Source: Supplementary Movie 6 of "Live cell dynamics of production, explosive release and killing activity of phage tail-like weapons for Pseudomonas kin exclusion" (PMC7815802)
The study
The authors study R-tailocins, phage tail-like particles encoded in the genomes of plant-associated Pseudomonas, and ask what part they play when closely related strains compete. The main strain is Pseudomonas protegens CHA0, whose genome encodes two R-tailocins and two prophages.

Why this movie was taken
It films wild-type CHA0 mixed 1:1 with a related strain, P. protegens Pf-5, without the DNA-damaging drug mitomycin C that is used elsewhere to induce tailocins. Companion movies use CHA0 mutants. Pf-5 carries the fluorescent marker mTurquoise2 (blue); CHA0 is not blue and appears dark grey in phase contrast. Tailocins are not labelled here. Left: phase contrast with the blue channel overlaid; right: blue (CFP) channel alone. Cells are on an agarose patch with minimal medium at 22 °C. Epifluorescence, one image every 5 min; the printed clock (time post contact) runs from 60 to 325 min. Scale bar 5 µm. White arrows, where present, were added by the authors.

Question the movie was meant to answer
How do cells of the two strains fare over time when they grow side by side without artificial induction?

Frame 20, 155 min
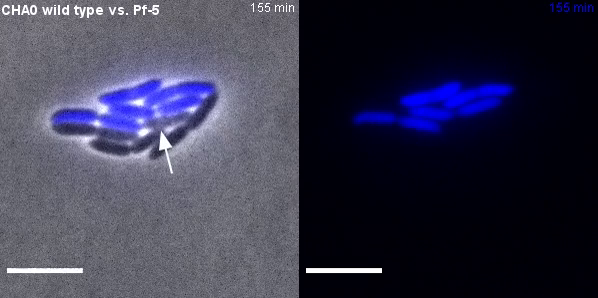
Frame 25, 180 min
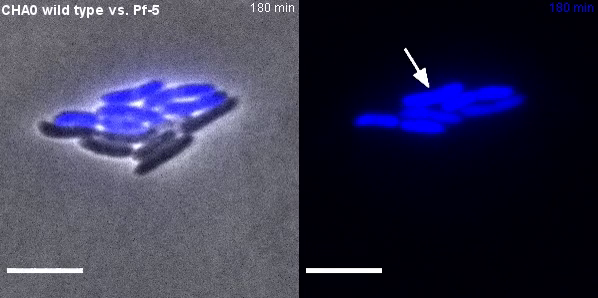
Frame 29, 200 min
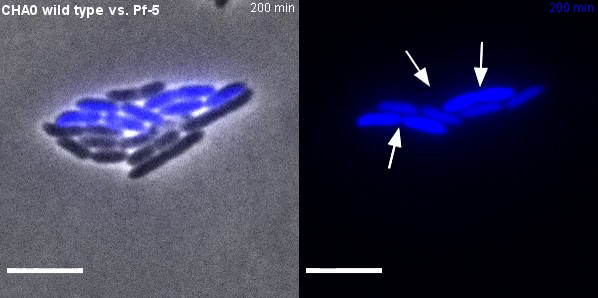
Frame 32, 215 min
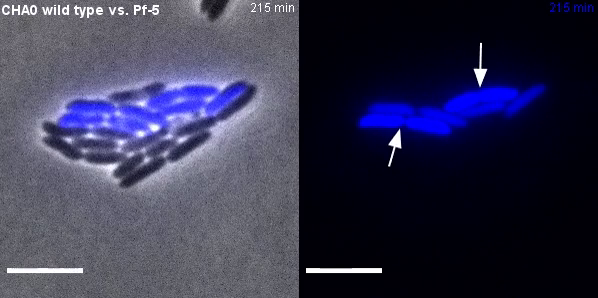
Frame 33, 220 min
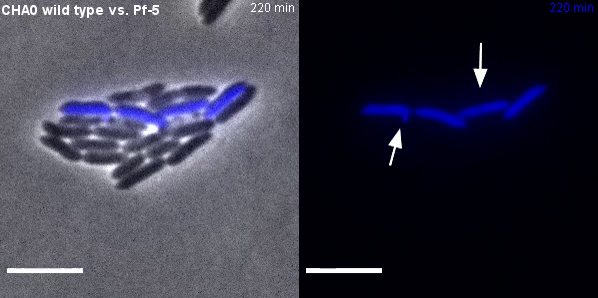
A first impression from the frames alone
Growth arrest precedes protein loss by tens of minutes, then envelopes fail within 5 min and in synchrony. Seen: six cells barely lengthen after about 155 min yet keep mTurquoise2. Two lose it between 190 and 195 min, and four in two separated pairs between 215 and 220 min, while growing neighbours keep theirs. Established: tailocins are thought to depolarise membranes, which need not release protein. Inference: a second, delayed step breaches the envelope, perhaps autolysins, loss of wall maintenance, or the victim's own prophage lysis genes. Synchrony of separate pairs suggests a timer started at a common moment.

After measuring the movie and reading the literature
Stalled bacteria lose their protein much later
In one film, all six sensitive bacteria that died beside a bursting neighbour had nearly stopped growing about 55 to 75 minutes before they suddenly lost their fluorescent protein, leaving rod-shaped ghosts; what causes the late loss was not tested.

The tests that would settle the cause could not be run: these films carry no voltage or permeability dye, the blue display is clipped, and frames are 5 min apart. The timer idea was testable and came out against.

What is seen is narrower but solid. In Movie 6, 6 of 6 lost Pf-5 cells, making 3 of 3 sister pairs, nearly stopped lengthening well before they lost blue. The upper pair slowed at 135-140 min and emptied at 190-195. The right pair slowed at 140-150 and the left at about 155; both emptied at 215-220. The right pair's later stall is by eye, because my trace failed, and the left pair still crept up 10%. Survivors in the same frames stayed bright, and no clock jump was found.

Other films show delayed loss too, with limits. In Movie 7, 4 of 6 segmented cells emptied at 190-205, after CHA0 lysis near 170 and 175-180. In Movie 9, 8 of 8 in one colony emptied at 210-245, after a burst near 180. Movie 10 agrees by eye. The control, Movie 8, shows none. Growth stop was measured by length only in Movie 6.

Several results weigh against a simple two-step clock. Two of six cells in Movie 7 and many in Movie 9's right colony look stalled yet keep their protein. In Movies 7 and 9 a second CHA0 burst shortly precedes the first loss, so a second hit may matter. In Movie 9 five of seven cells took 10-15 min to empty, not 5. All Movie 9 colonies became static together. In Movie 6 the upper pair slowed at or before the visible CHA0 fade. Brightening also occurs in Movie 8 without killing.

I still favour an early lethal hit and a later breach (0.75). The paper's culture assay supports it: Pf-5 colony counts were already about a thousandfold down at 15 min. Early depolarisation is established for R-pyocins but was not imaged. Wall failure, autolysins, a second burst and the victim's lysis genes are all untested.

Sisters fail together, perhaps through an unfinished septum; 2 of 3 pairs coinciding is within chance.

Fig. 6a shows the delay without measuring it. Supplementary Fig. 4, on the induced films, was not opened. The nearest opened paper, PMC8092213, has fast killing and ghost cells in populations; the single-cell interval is what remains new.

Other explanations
(1) Common timer, about 0.1: for, 4 of 8 Movie 9 cells fall at 220-225 and 2 of 3 Movie 6 pairs together; against, arrest staggered by 15-20 min in Movie 6 and losses spread over 210-245 in Movie 9 and 190-205 in Movie 7.
(2) Sisters share an unfinished septum or the same hit, about 0.6 for the pairing only: 3 of 3 Movie 6 pairs and one Movie 7 pair fail together; septum closure not resolved.
(3) A second CHA0 burst triggers the loss, about 0.25 (raised): in 2 of 2 measured other killing movies a second CHA0 lysis comes shortly before the first loss (Movie 7: 175-180, then loss by 190; Movie 9: 205-210, loss starts 205-210). No burst was identified just before 195 or 220 in Movie 6, but off-screen bursts are possible.
(4) The victim's own prophage or tailocin lysis genes, about 0.1: ghosts stay rod shaped while a CHA0 producer rounded up and vanished; not excluded.
(5) Growth stop from crowding, medium or field-wide change rather than tailocin, about 0.1: in Movie 9 all three Pf-5 colonies become static together; against, Movie 8 keeps growing and Movie 6 survivors grow beside stalled cells.
(6) Focus, display or splice artefact for the loss itself, below 0.03.

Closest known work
Nearest opened: PMC8092213 (passages): most P. syringae killed within a few minutes of tailocin; dyes sort populations into intact, permeable and empty ghost cells. Same: fast death and ghosts. Left as new: the interval between growth stop and protein loss in single tracked cells. PMC7815802 (source, passages and figures): same cells, no interval measured. PMC12694933 (review, passages): immediate depolarisation and end of ATP production by R-pyocins; no late leakage in what I read. PMC9213528 (passages): CHA0/Pf-5 receptors; no leakage time course found. Seen in searches but not opened: PMC13734089, PMC9927147, PMC13280938. Five searches gave no single-cell arrest-to-leak timing; the search covers titles and abstracts of open papers only.

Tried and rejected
Went against the reading or limited it: (a) R length trace failed from 160 min. (b) L kept lengthening slowly, 84.5 to 93 px. (c) U slowed at 135-140, at or before the main visible fade of the in-field CHA0 cell at 145-155, so that cell is not proven to be the source. (d) L's right sister turned pale in phase at about 175-190 while still bright blue: partial content loss or lifting out of focus, so phase change may precede blue loss. (e) In Movie 9 phase correlation at 190 rose in all three colonies (0.991, 0.984, 0.978), not only beside the burst, and it was 0.760 at 185 because of rearrangement; blue area still rose from 5,129 to 5,816 px at 185-205, confounded by brightening. (f) Loss was complete in one step for only 2 of 7 Movie 9 cells lost by 225; 5 of 7 took 10-15 min. (g) Brightening: also in Movie 8 without killing (mean 107 to 126) and in all Movie 9 colonies; clipped; late maturation possible. Rejected as proof of synthesis. (h) Stalled cells that kept signal in Movies 7 and 9. (i) Movie 9 pre-burst core values and Movie 7 pre-170 values not used, since masks do not follow growth. Clock jump rejected; global dimming rejected.

